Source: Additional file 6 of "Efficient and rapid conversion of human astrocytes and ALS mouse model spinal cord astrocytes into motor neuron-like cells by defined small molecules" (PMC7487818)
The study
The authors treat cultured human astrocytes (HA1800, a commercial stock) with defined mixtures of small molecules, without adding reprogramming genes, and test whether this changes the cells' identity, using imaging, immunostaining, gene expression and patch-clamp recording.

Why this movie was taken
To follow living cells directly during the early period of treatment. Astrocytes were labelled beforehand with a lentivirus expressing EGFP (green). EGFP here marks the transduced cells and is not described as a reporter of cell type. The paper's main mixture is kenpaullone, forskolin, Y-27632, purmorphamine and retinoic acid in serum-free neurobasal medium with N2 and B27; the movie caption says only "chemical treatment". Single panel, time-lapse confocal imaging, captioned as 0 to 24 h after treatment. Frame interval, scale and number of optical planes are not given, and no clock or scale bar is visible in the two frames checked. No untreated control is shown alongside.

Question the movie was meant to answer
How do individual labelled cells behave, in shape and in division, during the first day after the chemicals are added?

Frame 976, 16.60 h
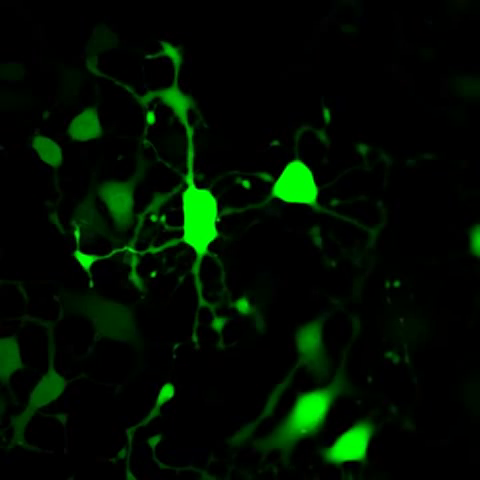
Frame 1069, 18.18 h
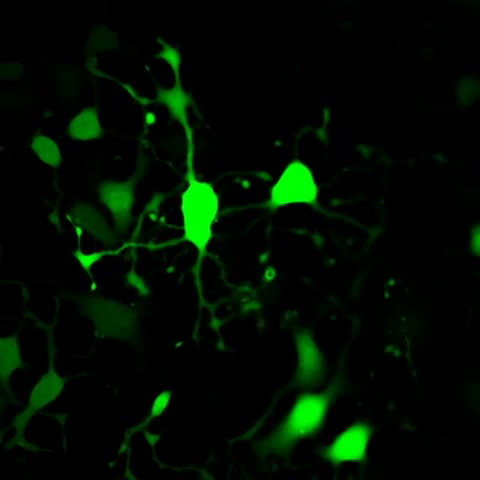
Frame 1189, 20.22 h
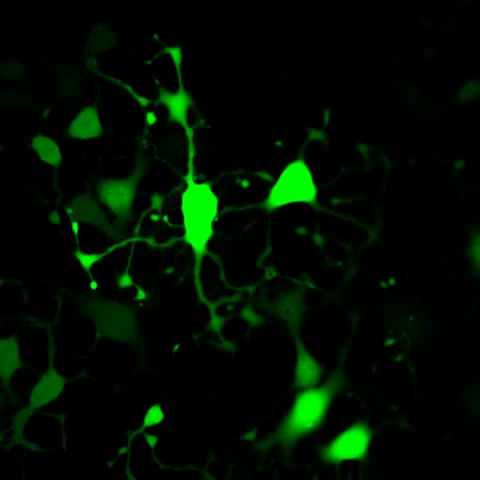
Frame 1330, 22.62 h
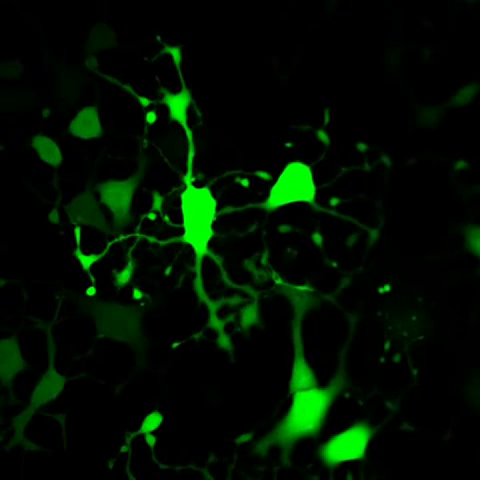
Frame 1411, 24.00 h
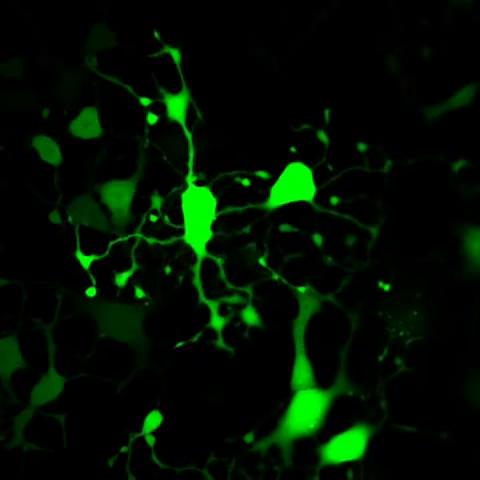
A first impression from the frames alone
The migrating cell repolarises at its free pole as its body comes up against another cell, resembling contact inhibition of locomotion without separation. Seen: the body moves down from about 15.8 h and reaches the brighter cell near 18 h. Around then the upper, free pole ruffles, the old downward leading process thins and fades by about 19.2 h, and a broad sheet grows directly away from the contact. The base flattens against the brighter cell with a thin dark gap and stays there to 24 h. Known: contact inhibition of locomotion suppresses protrusion at a cell contact and moves it to the free side, usually followed by separation. Inference: the contact may set the new axis while a cell-cell adhesion holds the body, turning a migrating cell into an anchored, process-bearing one. The earlier turn at about 4.9-5.6 h, near the neighbour's processes, could be a weaker case. The notes describe the reversal but do not link it to contact. The old leading process was already weakening by about 16.6 h, so contact may not be the trigger.

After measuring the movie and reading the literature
A moving cell docks, then sprouts backwards
One small migrating cell sent a new lobe to a neighbouring cell, moved its body up against it, and grew a process from its far side; this single event does not show that touching the neighbour caused the turn.

This rests on one event, in one cell, in one movie. The tests that would settle cause cannot be run: there is no depth, membrane or junction label, no untreated control, and only one collision.

The cell crawls with one process ahead of its body. The first reader saw it descend onto a brighter cell, lose that process and grow one in the opposite direction, and asked whether contact had turned it.

The main movements are real, but the order differs. At 15.1-15.4 h, with a wide dark gap still between the cells, a second lobe left its flank toward the brighter cell. The old process began to fade from 15.8-16.1 h, before the earliest estimate of lobe contact, 16.3 h. That estimate depends on threshold: 4 of 5 settings give 16.3-16.95 h and the strictest gives 17.8 h. The ruffle on the far side began at 17.7-17.8 h. The bodies were closely pressed only at 20.5-20.9 h.

Contact inhibition of locomotion predicts that the touching protrusion stops or withdraws and the cell turns away. Here the lobe did not retract and the body did not slow at contact. The body later surged to about 17 px/h toward the brighter cell, as the ruffle appeared. This timing suggests release at the upper pole as much as contact below: a faint arch there weakened just before the ruffle. A neighbour's processes were also active above, and the new sheet grew to meet them.

Evidence for the reader's idea remains: the ruffle follows lobe contact at most thresholds, lies opposite it, and the brighter cell's edge briefly recedes about 5 px. Against it, 2 of this cell's 3 broad new protrusions arose without a visible collision, although thin strands and unlabelled cells mean that contact was not excluded. The fading also lacks a clean control, because other processes dimmed too.

The best reading is protrusion switching that ends in docking, about 60%. Adhesion is inferred.

Figs 1-3 and Additional file 5 show nothing on this event, and the passages read do not mention it. Additional file 4b, with stills of this experiment, could not be opened. The nearest known work, on Schwann cells, describes adhesion and repulsion together and warns that random protrusions mimic repulsion; spontaneous switching is also known. What is left as new is one cell's sequence in a different cell type.

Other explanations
1. Contact-induced repolarisation with adhesion (the reader's idea; about 12%). For: 4 of 5 thresholds put lobe contact 0.8-1.5 h before a far-side ruffle; the partner's edge recedes about 5 px and recovers. Against: no lobe retraction, no slowing at contact, the old process fading earlier, and a much longer lag than the roughly 6-7 min in osteoblasts. Y-27632, in the paper's main mixture, blocked induced retraction there; whether it was in this movie's treatment is not stated.

2. Release of an upper-pole attachment (about 15%, raised after). For: a faint arch joins the upper-right pole to the brighter cell's process from about 13-14 h; its bottleneck signal falls from 18.4 (frame 1006) to 7.0 (1036), just before the ruffle (1045), and the body's surge to about 17 px/h starts then. Against: values are faint, may be crossing processes, and return to 9-10 at 1051-1066.

3. Cue from the neighbour above (about 8%). For: its processes ruffle near (270,270) from 16.75 h and the new sheet grows that way and ends on one. Against: one coincidence.

4. Focus or projection artefact for the apparent contact and fading (about 5%). For: a sharpness index for the left group rises from about 5 to 8 over frames 1039-1093; other processes dim too; heights unknown. Against: no whole-field jump at 1042-1048, and the ruffle evolves locally.

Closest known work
Nearest: PMC11052573 (opened, passages). Schwann cells show contact inhibition needing N-cadherin and Slit2/3, with adhesion and repulsion coexisting in groups; it also warns that random protrusions and retractions give many apparent repulsion events even when contact inhibition is lost. Same: process-bearing glia, polarity away from contact without leaving the group, and the same risk of misreading. Differs: there retraction is scored in many cells; here there is one cell and no retraction.

PMC3522601 (opened, passages): isolated Schwann cells spontaneously change form and direction; 12.5% of 16 DMSO-gradient controls reversed. Y-27632 promoted process extension but reduced soma translocation. Same: switching without collision. Differs: no docking; Y-27632 slowed the soma there.

PMC4552721 (opened, passages): neural crest cells protrude away from contact, then separate; other types, and confined cells, stay together.

PMC5482063 (opened, passages): osteoblast protrusions collapse about 6 min after contact, distal ones form about 1 min later; Y-27632 abolished induced retraction.

PMC5988567 and PMC8766310: seen in search only. No paper with chemically treated astrocytes showing this was found.

Left as new: only the cell type and the lobe-dock-then-opposite-sprout sequence, in 1 cell.

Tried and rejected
- Body collision as the trigger: the ruffle (17.8 h) precedes close body apposition (20.5-20.9 h), though apparent lobe contact usually precedes the ruffle.
- My own draft claim that the body sped up because of contact: rejected; speed was flat at contact and rose with the ruffle.
- The 5 h turn as a weaker repulsion case: the new lobe starts near the pole linked by a thin strand to the brighter cell, with no visible collision.
- The lower-left bipolar cell as a collision-free reversal: it retracts from about frame 901, but a thin link near a neighbour's tip breaks, so ambiguous.
- Whole-field jump at the ruffle: not found. One scan-line glitch at frame 1039.
- Intensity controls for process fading: two dimmed as well and one region was empty, so they do not clear the fade of a focus contribution.
- Collision versus non-collision scoring: impossible with 1 collision.

